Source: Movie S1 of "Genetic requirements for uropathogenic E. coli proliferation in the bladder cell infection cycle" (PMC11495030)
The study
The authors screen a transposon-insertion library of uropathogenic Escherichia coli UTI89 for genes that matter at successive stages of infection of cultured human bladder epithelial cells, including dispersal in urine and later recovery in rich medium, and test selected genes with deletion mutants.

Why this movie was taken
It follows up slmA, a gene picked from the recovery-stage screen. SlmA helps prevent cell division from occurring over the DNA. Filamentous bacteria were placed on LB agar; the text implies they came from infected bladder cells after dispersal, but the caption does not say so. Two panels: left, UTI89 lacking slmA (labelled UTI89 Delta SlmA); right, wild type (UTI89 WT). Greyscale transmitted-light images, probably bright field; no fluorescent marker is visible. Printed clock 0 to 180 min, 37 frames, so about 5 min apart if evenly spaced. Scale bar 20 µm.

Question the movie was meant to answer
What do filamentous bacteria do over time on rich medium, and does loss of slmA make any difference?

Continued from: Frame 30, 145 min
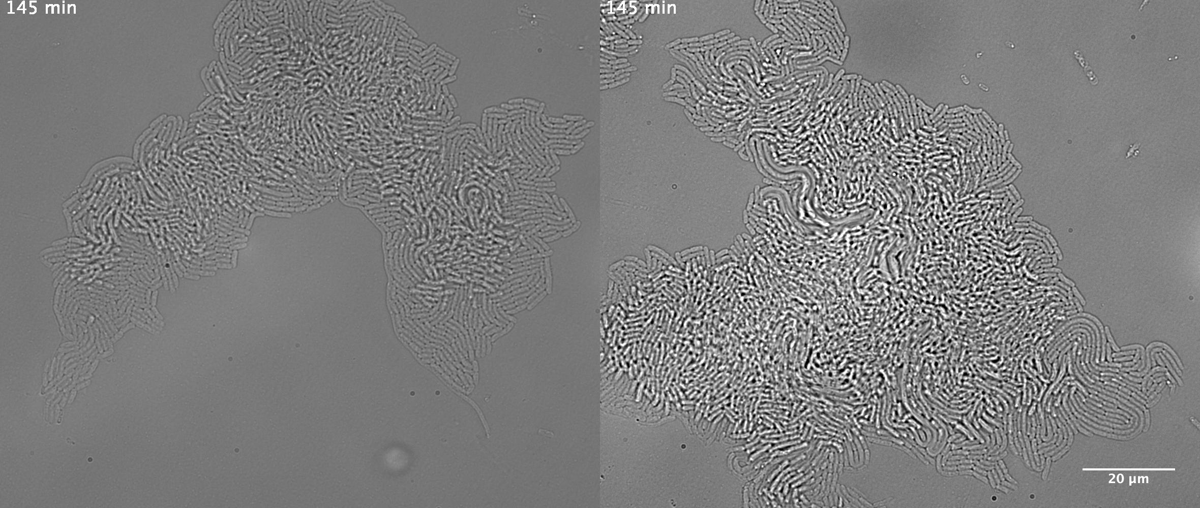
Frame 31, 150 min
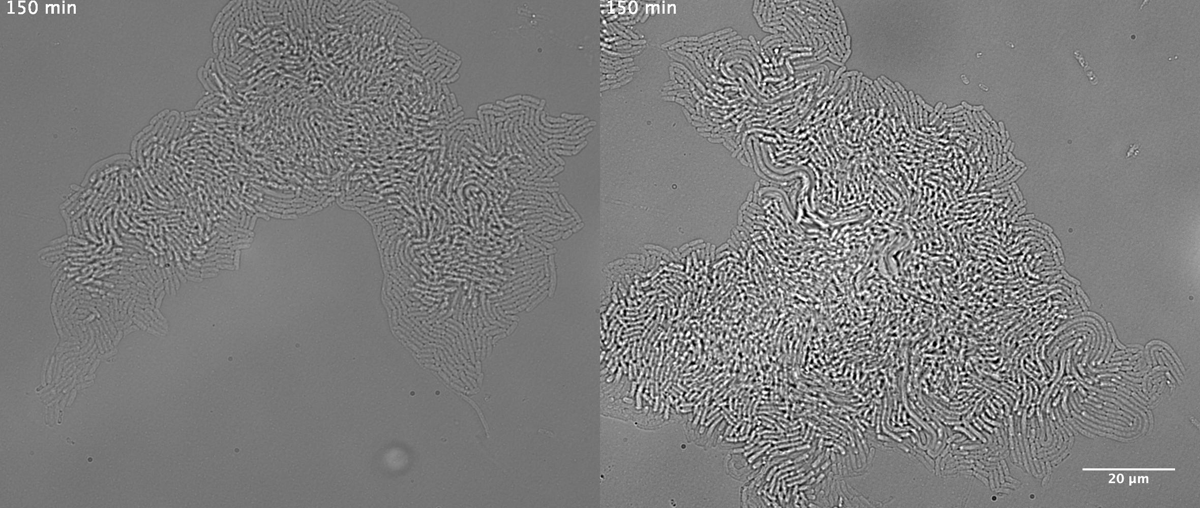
Stacking keeps spreading outward from the crowded interior in both strains, so rods near the margin now also overlap. In wild type, overlapping rods reach the base of the right-hand lobe, and the nested curved rows in the lower interior break into short, differently angled rods. In ΔslmA, the stacked zone fills more of the neck between the upper lobe and right-hand raft, while outer edges gain only about 1 µm. Rods probably still grow throughout, with much of the added volume going upward. The finer grain in the middle of the ΔslmA upper lobe could mean deeper stacking or cells leaving focus.

Wild-type long cells are still being folded: the central chevron gains a second bend above the first, becoming S-like, and the marginal cells kink more sharply as rods cover their lower arm. Neither shows a clear new cut, so folding under compression is the likelier reading for this step, although the marginal cells did divide earlier. Loss of SlmA has no visible effect on this stage.

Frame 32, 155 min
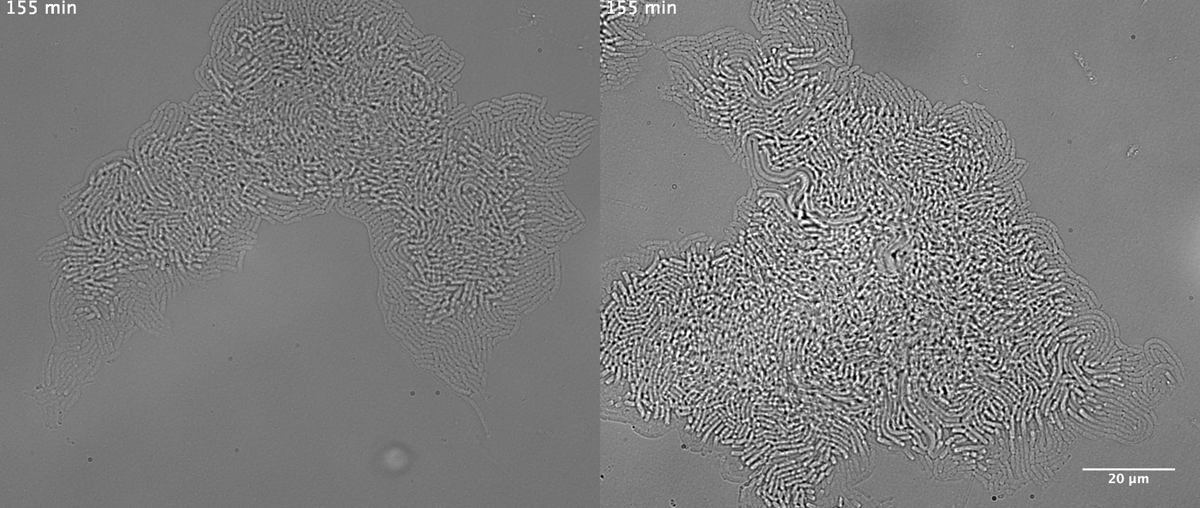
Overlap is deepening in both strains, and in wild type it is now burying the remaining long cells. Within 5 min the central S-shaped bundle loses sight of its upper bend, leaving a blurred, shorter chevron, while short, differently angled rods fill the place of its arms. A smooth parallel bundle below it is covered from one end in the same way. Neither shows separating ends, so rods climbing over them explain the loss better than division does. At the margin, the long cells stay exposed: their kink rounds into a tight hook and the lower arm bows around the rods beside it, still without a clear cut.

In ΔslmA, stacking reaches the flat rows along the upper lobe's inner edge and spreads further through the right-hand raft, while the tails stay flat. Fine grain widens in both interiors although single-layer rim rods remain resolvable, so deeper layering is likelier than focus drift alone. With septa hidden there, later frames can say little about SlmA's effect on division.

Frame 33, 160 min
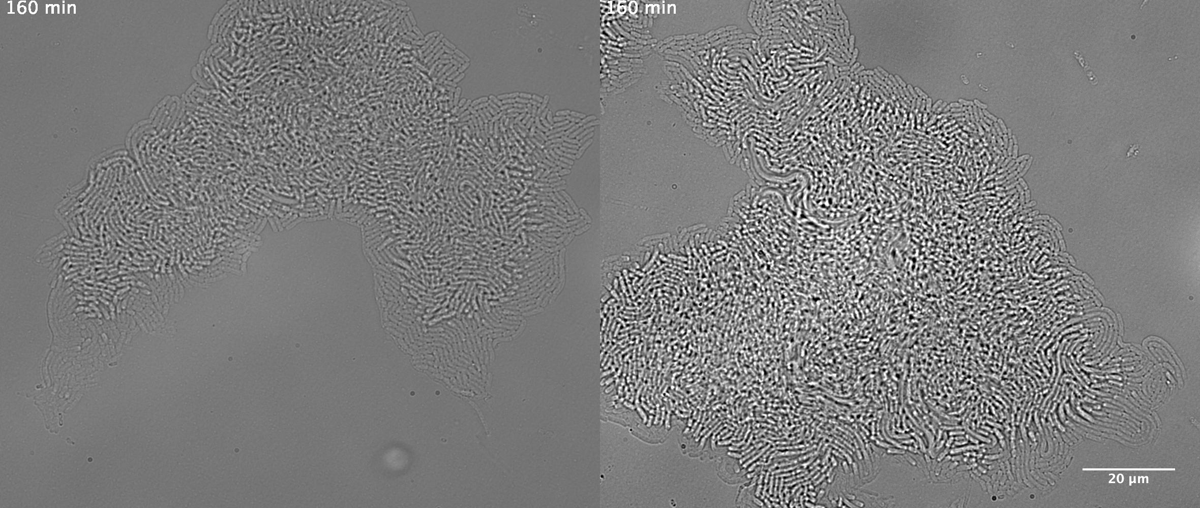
The interior cells of both strains are still being rearranged in depth more than the colonies spread, and wild type's central long cells are almost lost under short rods. The remaining chevron breaks down within 5 min into a small smooth patch with faint, discontinuous arms. No new poles separate there, so burial remains likelier than division, though a hidden cut is possible. The marginal long cells keep their hook while short rods stay nested inside the curve. They probably resist tilting because they are held along their length, so they now act as a bent barrier around which dividing rods pack.

In ΔslmA, fine grain spreads through the right-hand raft and the distinct bright rods there become fewer. The single-layer tails also fade, so focus must contribute, and I gave deeper layering too much weight at 155 min. Outer edges barely advance, and nothing here separates the strains.

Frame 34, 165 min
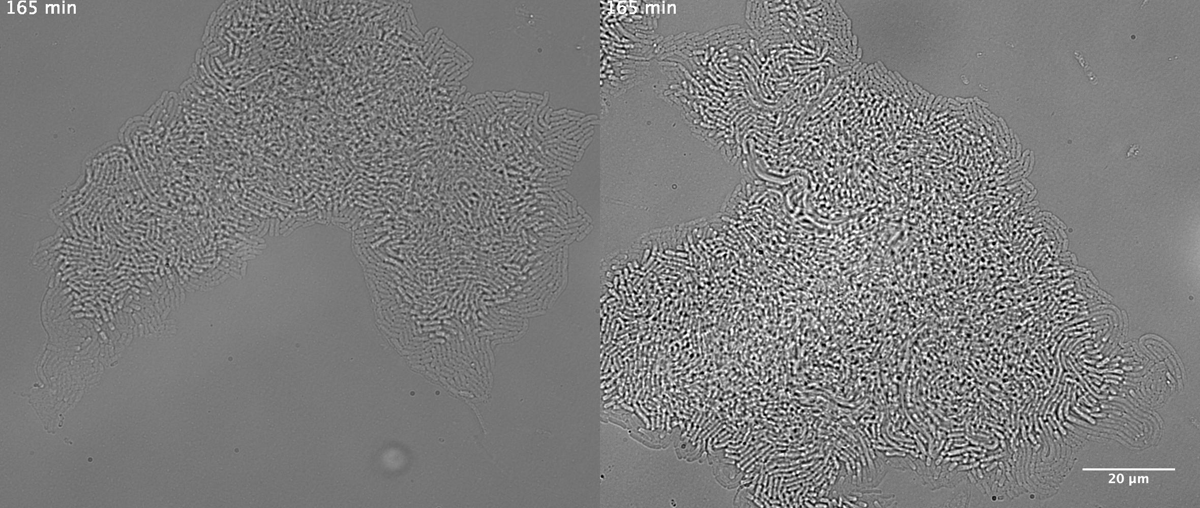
Rods of both strains are still growing into a colony that mostly thickens, and in wild type the overlap is now advancing into the flat rim. Along the upper right wild-type margin, overlapping rods take over some of the inner rim rows, while the outermost rods move out by less than 1 µm. Just inside, nested rows that still ran parallel at 160 min break into short, differently angled rods. The flat rim stays equally sharp, so real reorientation is likelier here than focus drift. Rim rods can still push outward, but probably not fast enough to relieve the growth behind them, so the boxed-in rows tilt or are overrun.

The last smooth patch at the wild-type centre shrinks to faint streaks without any new ends separating, which again fits burial. The marginal long cells keep their hook and show no new cut in the part still exposed.

In ΔslmA, fine grain spreads through the left raft and overlap creeps toward the flat tails. This is the same behaviour, and hidden septa leave SlmA's role in division untested here.

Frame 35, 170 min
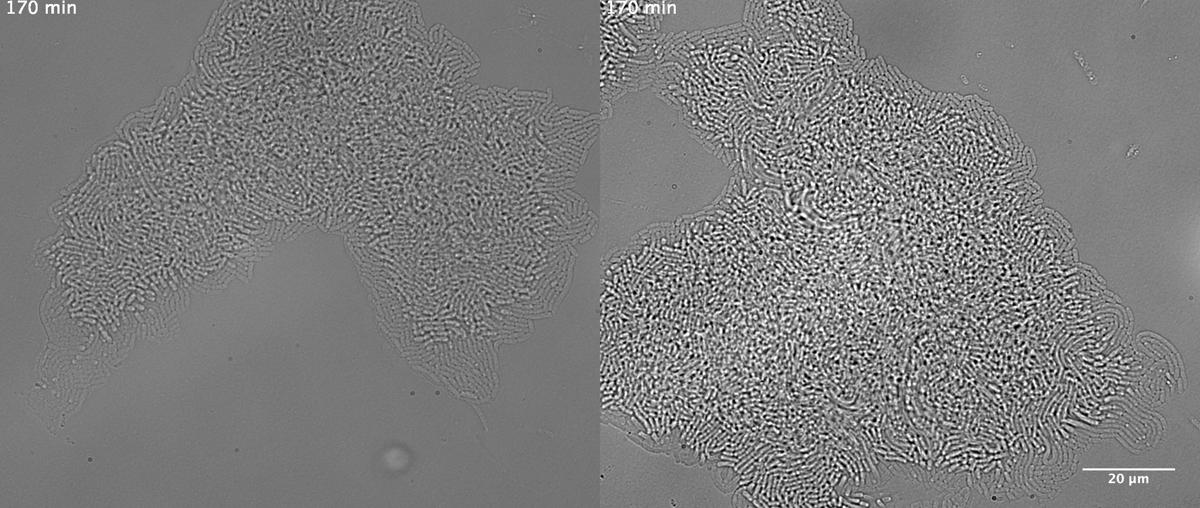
The wild-type colony is now overrunning its last exposed long cells, so long cells resist tilting but do not stop the rods around them. At 165 min the marginal hook was still a continuous smooth cell edge. By 170 min its outer arm is mostly lost among short rods, leaving a few separate arcs where the bend was. Rods on both sides also close in on the notch that kept it exposed, so growth there probably pushed them over and against it. No new pair of poles clearly separates, so burial is likelier than another division, though a hidden cut remains possible. The bent barrier I proposed at 160 min was therefore only temporary.

Nested rows in the lower right wild-type lobe also become more prominent, consistent with overlap reaching flat rows there. In ΔslmA, fine grain spreads through the right-hand raft and a few bright cells appear in the flat left tail. Both colonies continue to thicken, with no visible effect of SlmA.

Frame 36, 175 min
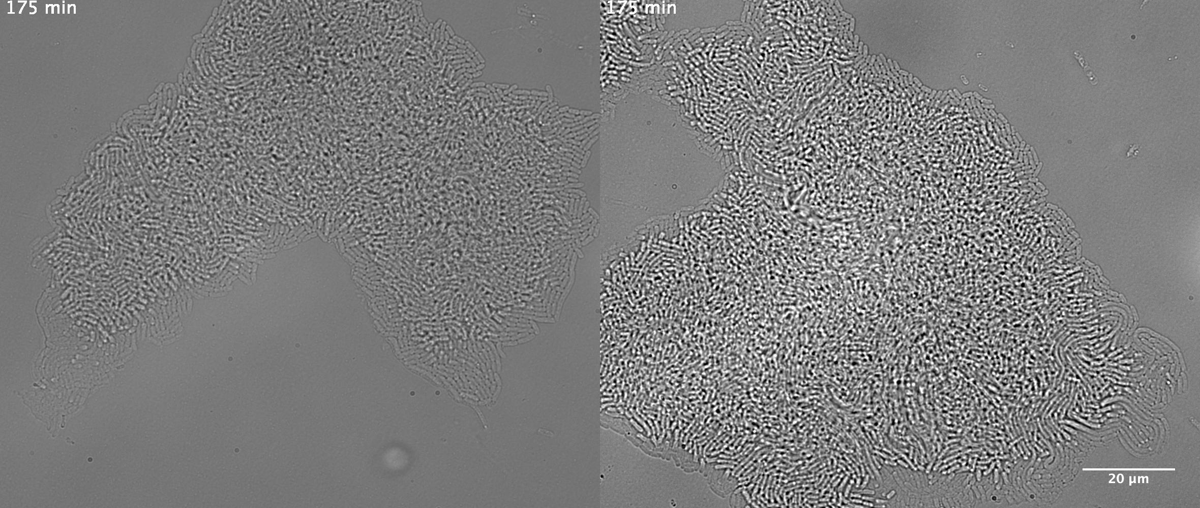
Growth in both strains is still mostly reworking the crowded interior, and the last trace of wild type's marginal long cells is nearly gone. The arcs that marked their bend at 170 min shrink to a small V only a few micrometres across, with faint streaks below it and short rods on either side. Squeezing may have pinched the bend tighter while rods covered its arms. No daughter ends can be followed apart, so this does not show that the cells divided.

In the lower wild-type interior, a curved bundle that stood out at 170 min gives way to finer grain, while overlapping rods reach further into the lower right lobe. Rods there are probably tilting or climbing as growth behind them outpaces the rim's small outward advance.

In ΔslmA, fine grain extends through the neck and right-hand raft, though focus may contribute, and the tails stay largely flat. Both strains keep thickening, and division differences remain hidden by overlap.

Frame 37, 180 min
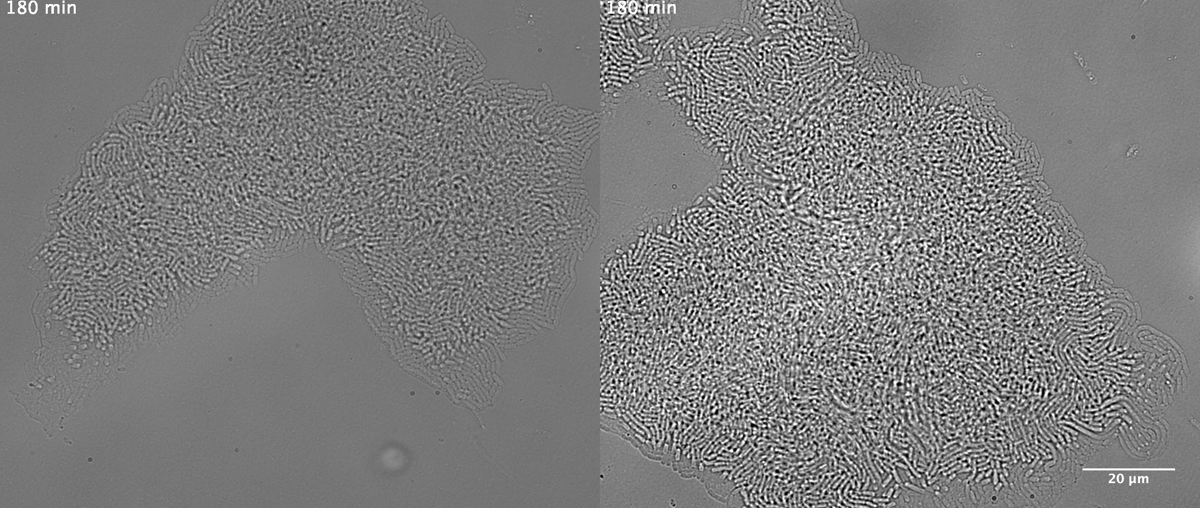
Growth in both strains is now carrying overlap into the last flat lobes. In wild type, bright, differently angled rods appear inside the outermost right-hand lobe, which still held nested single-layer rows at 175 min. In ΔslmA, bright rods move into the base of the left tail, whose faint tip seems to reach a few micrometres further out. Even cells with free space beside them are therefore being overrun, probably because growth behind them outpaces their outward sliding. The small wild-type V persists, so its burial has stalled for now. Interior grain looks more streaked in both panels, so focus may contribute.

Over three hours on rich agar, both strains went from long filaments to thickening colonies of mostly short rods. SlmA is thus dispensable for this reversal. With few starting filaments, no DNA label and septa hidden by overlap, a modest delay, cuts over nucleoids or reduced daughter survival cannot be excluded.

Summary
In filamentous UTI89, elongation has continued without completed division. Normally FtsZ rings build septa, while SlmA on the chromosome disrupts FtsZ over DNA. No ring or chromosome is labelled here, so division shows only as notches and separated pieces.

At 0 min both strains are mostly long, smooth-sided filaments, with a few ΔslmA cells only about 7–9 µm long. They elongate on rich agar. Notches appear in short ΔslmA cells by 5 min, and clear cuts appear in both strains by 10 min and in long ΔslmA filaments from about 20–25 min. By 55 min, both contain staggered short rods beside uncut stretches. As new poles push against neighbours, daughters slide into parallel rows, so by 105–115 min filaments have become rafts that still trace their parents. Interior rods then run out of sideways room and probably tilt or climb. Overlap is patchy in ΔslmA by 125 min, dominates much of both interiors by 160 min, and reaches the last flat lobes by 180 min, while spreading in area slows. A few long, wide wild-type cells fold instead and are gradually buried.

Not every filament recovers. Thin filaments in both strains fade early and never regrow, and one ΔslmA filament loses most of its contrast between 35 and 40 min while its neighbours stay sharp, most likely by lysis.

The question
Partly answered. The filaments grow, divide repeatedly and become colonies of mostly short rods, which the frames at 0, 55 and 115–135 min show clearly. SlmA is therefore not required for this reversal in the filaments filmed. That fits earlier work in which SlmA is one of several partly redundant systems for placing division, none of them strictly essential [PMC4396457].

No convincing ΔslmA defect appears, and no delay: visible cuts begin by 10 min in both strains. Starting length and tangling differ between panels and too few filaments were filmed to compare rates. Cuts over DNA, subtle timing changes and the proportion surviving cannot be judged, and after about 125 min overlap increasingly hides septa.

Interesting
One wild-type lineage becomes roughly 2 µm wide, against about 1 µm for nearby rods, and divides at about 65–80 and 110–115 min into daughters that stay 10 µm or longer. Septa therefore work but are widely spaced. Wall damage or a shortage of division proteins relative to cell volume are guesses. In other UTI89 filaments, early divisions can also give abnormally long cells that correct over later generations [PMC9233674]. The widening and the cuts are fairly certain; labelled FtsZ, a DNA stain and an SOS reporter would test the cause.

Those long cells buckle within the layer while short rods around them overlap. Cell length may therefore set how crowding is relieved. I am moderately confident; three-dimensional imaging of colonies with controlled cell lengths or softer agar would test it.

Growth restarts at different times in different cells. One wild-type filament grew from 24.6 to only 26.2 µm in the first 10 min, a doubling time near 110 min, but from 38 to 47 µm between 35 and 45 min, near 34 min. Meanwhile its neighbour gained about 3 µm in the first 5 min, and a short ΔslmA cell doubled in about 25 min. A lag therefore seems to belong to individual cells rather than to the whole population. Confidence is moderate for the single filament and low for the generality; tracking many filaments with a ribosomal reporter, with and without prior growth in rich medium, would test it.

Death of some filaments could be a cost of filamentation. In earlier work, filaments released from infected bladder cells that died were on average longer than those that survived [PMC9233674]. A viability dye on many filaments of each strain would show whether SlmA changes those odds.

